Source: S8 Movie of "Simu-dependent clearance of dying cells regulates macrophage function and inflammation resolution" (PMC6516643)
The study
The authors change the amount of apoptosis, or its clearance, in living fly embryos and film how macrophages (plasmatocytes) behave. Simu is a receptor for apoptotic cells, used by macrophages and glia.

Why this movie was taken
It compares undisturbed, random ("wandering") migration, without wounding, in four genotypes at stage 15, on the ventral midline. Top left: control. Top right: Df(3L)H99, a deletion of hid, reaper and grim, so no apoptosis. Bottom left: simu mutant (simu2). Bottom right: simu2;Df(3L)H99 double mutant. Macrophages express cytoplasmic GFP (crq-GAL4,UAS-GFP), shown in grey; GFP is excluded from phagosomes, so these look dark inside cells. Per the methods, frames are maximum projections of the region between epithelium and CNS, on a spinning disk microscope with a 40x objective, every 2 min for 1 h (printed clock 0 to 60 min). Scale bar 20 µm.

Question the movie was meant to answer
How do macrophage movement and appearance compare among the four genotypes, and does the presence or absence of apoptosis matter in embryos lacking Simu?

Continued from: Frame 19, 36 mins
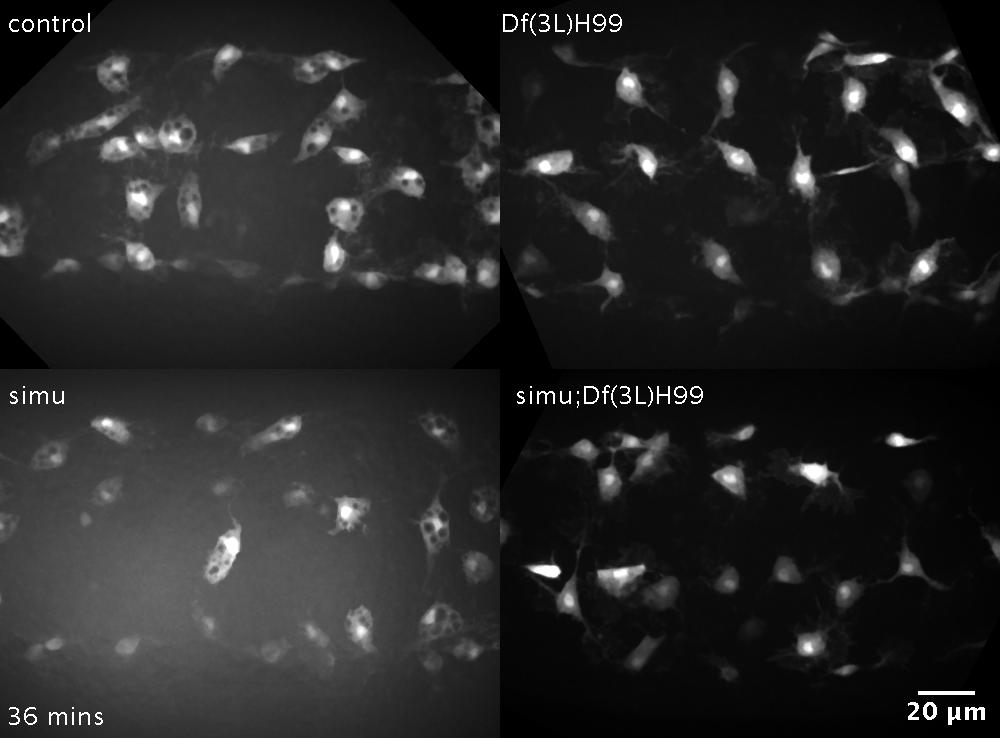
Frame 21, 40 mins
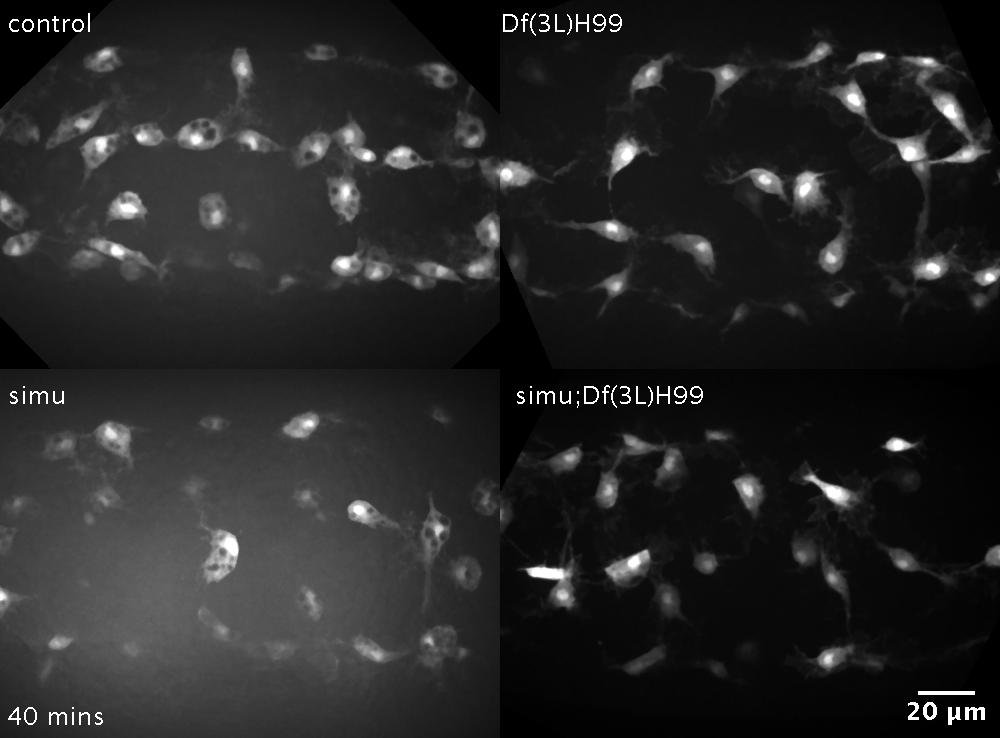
Control macrophages, still vacuolated, now string out along the midline. One draws about 8 µm into line, while another parts from the partner it was pressed against, the gap between bodies widening from about 12 to 18 µm after 38 min. Nearby, a vacuolated cell just off the midline and a lateral-track cell separate from about 15 to 25 µm, a faint thread remaining. Contact repulsion fits the partings, but not the alignment, which may reflect guidance along the midline.

In H99, a midline cell crosses about 12 µm to meet its neighbour, which an earlier partner's process has just let go. That partner becomes a star-shaped hub instead, joined to cells above and beside it. A dimmer macrophage lies against the hub and sends a long process toward a lateral-track cell.

Without Simu, the spiky, vacuolated cell polarises into a teardrop, and the large one loses its tail, then spreads with fresh fine processes while its body stays put: remodelling without travel. Solid double-mutant cells loosen their lateral cluster, and one elongates while moving about 9 µm.

From 20 to 40 min simu cell bodies again average the least, about 1.3–1.4 µm/min against 1.8–1.9 in control and H99, with double mutants between at about 1.6.

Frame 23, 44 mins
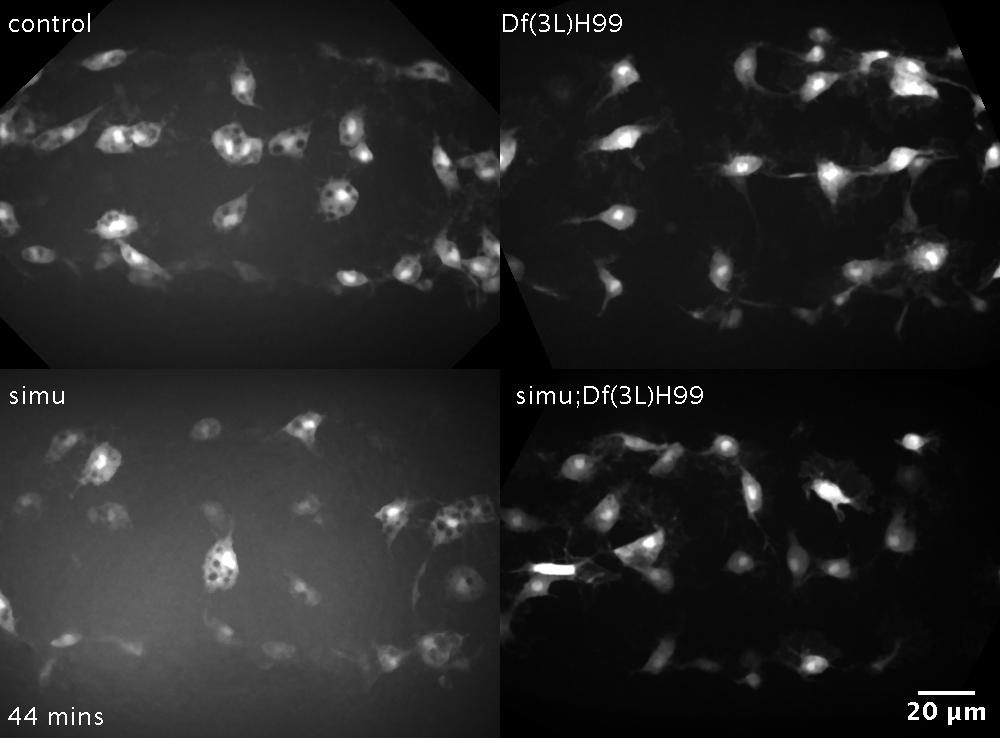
H99 macrophages that have just met pull apart while staying tethered. The midline pair, bodies about 14 µm apart at 40 min, stand 20 µm apart at 42 and 30 µm at 44, with a lengthening thread between them. Contact repulsion would explain the parting, the thread being adhesion that has not yet failed. One of the pair meanwhile links to the former hub, while the cell above drops its hub contact and moves about 12 µm toward the lateral track. The dimmer macrophage still lies against the former hub, its process shortened and broadened.

The simu teardrop advances about 10 µm by 42 min with its pointed end first, suggesting protrusion or traction there, then becomes spiky beside its neighbour. Still vacuolated, it matches a control cell's 11 µm step along the midline in the same two minutes, so a simu macrophage can match a fast control step.

A solid double-mutant cell replaces a long process with a broad fringe, probably lamellipodium, while another recoils its tail.

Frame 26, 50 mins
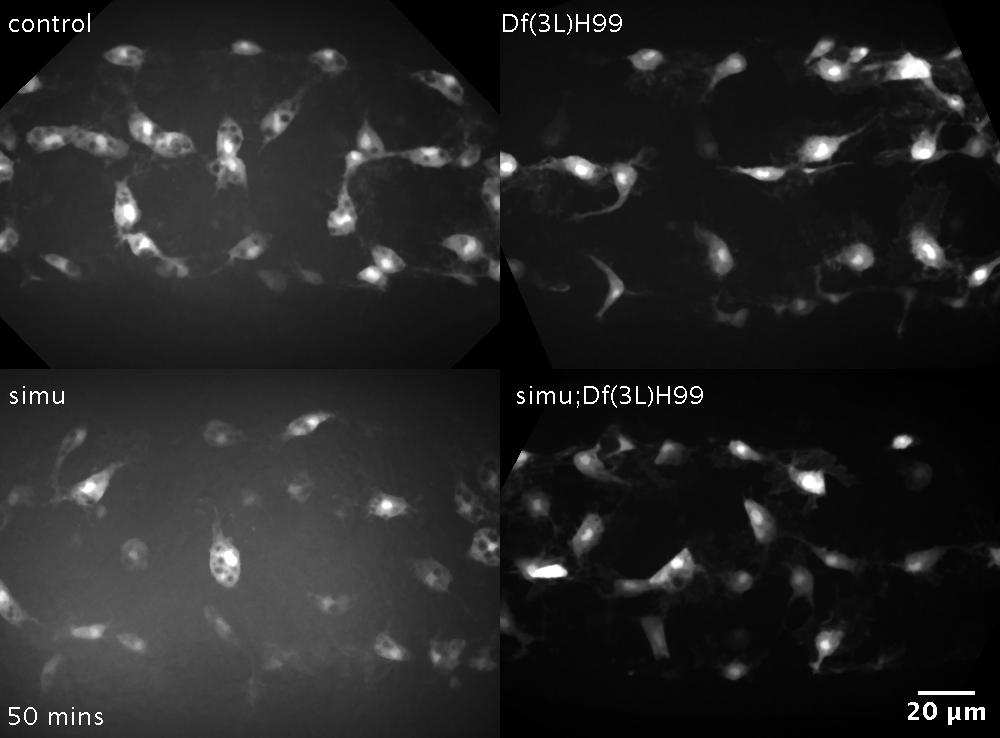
H99 macrophages show that a tether can pull as well as trail. The midline pair stay about 32 µm apart until 48 min, one cell reaching back to touch an off-midline macrophage's process. By 50 min that contact is lost and the cell has moved about 9 µm toward its tethered partner, bringing the bodies to about 21 µm. Contact repulsion at one end and myosin tension along the remaining thread would both contribute, so a thread is not merely adhesion yet to fail. Nearby, one cell moves about 12 µm to meet a neighbour, then shifts away as that neighbour enters the midline.

A vacuolated control macrophage crosses about 13 µm to the lateral track, while the largest becomes a teardrop linked into a midline chain. The large vacuolated simu cell lengthens its process with almost no body movement; a dimmer one travels about 12 µm. Double-mutant cells remain mostly solid, though one holds a rounded dark pocket beside its nucleus from 46 min on, possibly a vacuole or a fold, so "unvacuolated" may not be absolute.

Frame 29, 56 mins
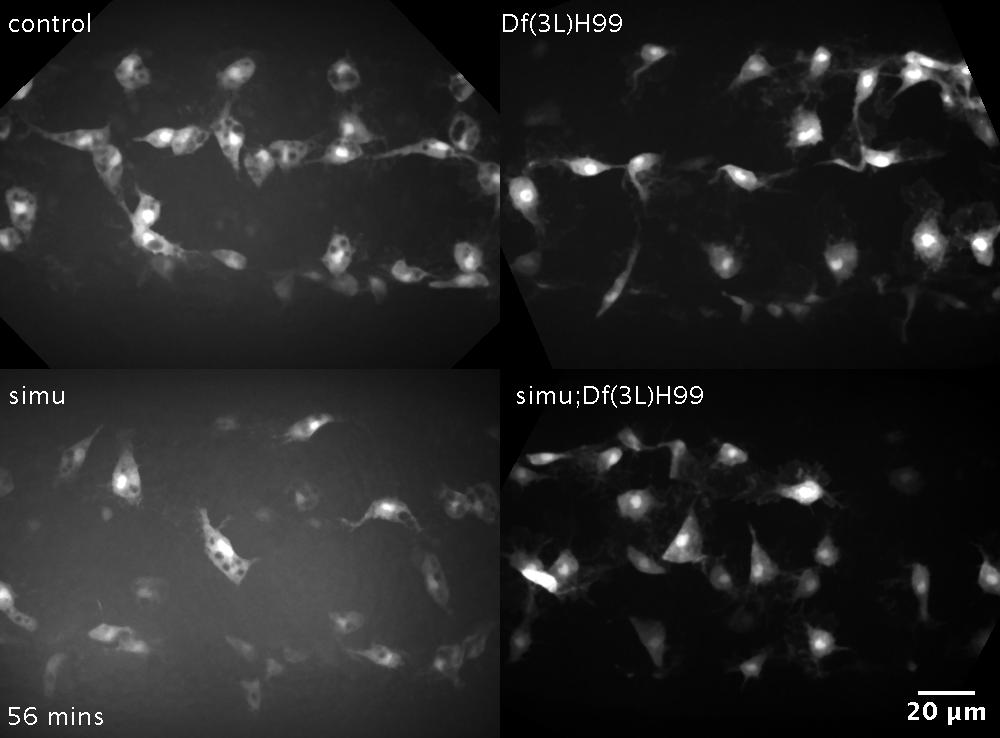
H99 macrophages gather and then scatter, much as contact repulsion predicts. By 54 min a midline cell has moved about 12 µm toward two neighbours, its process meeting theirs. By 56 min all three have rearranged: the long spindle recoils into a compact body about 10 µm away, and the middle cell leaves the midline by a similar distance, rounding up with a spiky edge. A process of roughly 30 µm now joins the newcomer to a lateral-track macrophage whose body has hardly moved.

A vacuolated control cell pulls its tail off the lateral track and travels about 12 µm to the midline. The large simu cell spreads a fresh front at its rounded end, vacuoles and all, again without much travel, while another simu cell moves about 11 µm.

The double-mutant cell with the dark pocket still has it at 52 min, but is solid by 54 min and ends about 8 µm away at 56, so the pocket was more probably a fold or transient vacuole than a lasting phagosome.

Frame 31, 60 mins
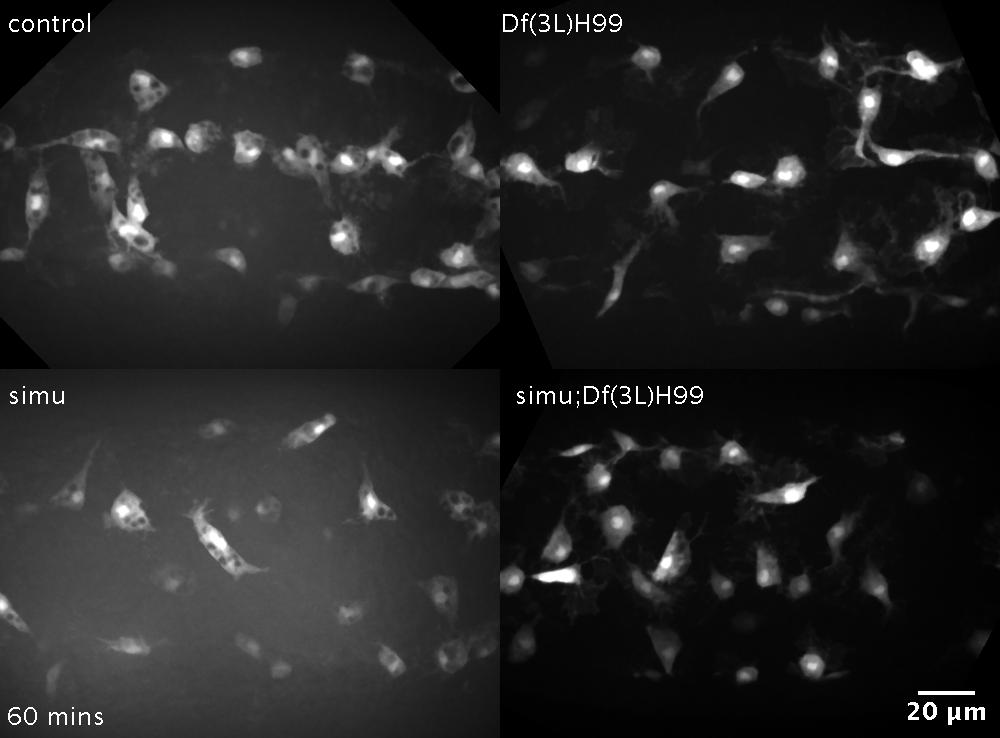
An H99 macrophage that seemed driven off the midline comes straight back. By 58 min it has a broad process joined to its former neighbour, and by 60 min its body has moved about 12 µm to lie against that cell. Contact repulsion alone would not predict this, so traction along the link, or chance, must also contribute. Nearby, the tethered pair lose their thread and part from about 18 to 29 µm.

Reach-then-pull works in corpse-laden cells too: a control macrophage extends along the midline by 58 min, then moves about 12 µm into the group. A vacuolated simu cell moves about 10 µm, while the large one elongates without travelling. A solid double-mutant cell moves about 15 µm.

Over the hour all four genotypes stayed motile, but not equally. Cell bodies averaged about 1.8–2.0 µm/min in control and H99, 1.3–1.5 in simu and 1.5–1.7 in double mutants, so in these embryos simu cells are slower and removing apoptosis partly restores their pace. Vacuolation persisted in control and simu and was largely absent without apoptosis, so simu vacuoles most likely come from dying cells. Control cells are as vacuolated as simu cells yet faster, so engulfed load alone cannot explain the slowing; contact with uncleared corpses, unlabelled here, is a likely alternative.

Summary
Plasmatocytes patrol the space between epithelium and CNS, where they engulf dying cells, crawl, and make and break contacts. At 0 min, control and simu macrophages already carried GFP-excluding vacuoles, probably phagosomes. H99 and double-mutant cells were largely solid, and these differences lasted to 60 min.

Cells in all four genotypes stayed motile, their larger moves covering about 10–20 µm over a few minutes. Vacuolated control cells crossed about 20 µm at 8–12 and 20–24 min, so a phagosome load did not preclude fast steps. A simu cell stretched to 30 µm at 28 min and to a 55 µm threadlike span at 32 min, then recoiled by 36 min. H99 cells built a midline hub at 12 min, dismantled it by 16, and kept remaking links.

Partings after contact (16–20, 40–44 min) fit the known contact repulsion of these cells (PMC4398973), but re-pairing at 28 and 60 min suggests traction or guidance also acts. Actin protrusion and myosin retraction are inferred.

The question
Appearance is clear throughout: control and simu macrophages are vacuolated (about 0.8 and 0.6 clear dark holes per cell by a conservative count), while H99 and simu;H99 macrophages are mostly solid (under 0.1). Apoptosis therefore matters for appearance without Simu. Uptake continues in simu mutants, and in the paper's S11 movie some simu macrophage vacuoles contain caspase-positive bodies; its efficiency is not shown here.

Movement differs too. Mean body speed over the hour was about 1.8–2.0 µm/min in control and H99, 1.3–1.5 in simu and 1.5–1.7 in simu;H99. Simu cells are thus roughly a quarter to a third slower than control, as in the paper's S4 movie, and removing apoptosis recovers part of the loss. The slowing of simu is firm in this embryo; the rescue is weaker, overlapping simu under some tracking choices. Control cells are at least as vacuolated as simu cells yet faster, so engulfed load alone is a poor explanation. Uncleared corpses outside the macrophages are a better candidate: S11 shows many around simu cells, and in repo mutants excess apoptosis slows macrophages without tracking their vacuole number and is rescued by H99 (PMC7428013). Limits: one embryo per genotype, hazier simu images, and some identities lost when cells touch.

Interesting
1. H99 macrophages share long processes and hubs (0, 12–16, 44 min), carrying roughly two to three times the thin-process length per cell of control. Double mutants lack corpses too, yet their processes average no longer than control, so freedom from corpses alone does not explain the shape; Simu may be needed for it, or the embryos differ in tissue or brightness. Fairly sure of the shape, unsure of the cause. Test: measure process length and contact lifetime in more embryos, and block apoptosis by another route, such as p35 expression, with and without Simu.

2. Shape change can occur without travel. The large simu cell repeatedly elongated and re-fronted with little net movement (40–60 min), and an H99 cell did likewise at 16 min. Adhesion or poor front–rear coordination could hold the body. Fairly sure for these cells, not that it depends on genotype. Test: track nuclei and outlines together with actin and myosin reporters.

3. A few double-mutant cells show dark pockets (one rounded pocket at 46–52 min, gone by 54; small ones in a midline cell at 60 min). They could be folds, macropinosomes or engulfed non-apoptotic debris. Low confidence. Test: image phagosome membrane and acidification markers, and stain for cleaved DCP-1.

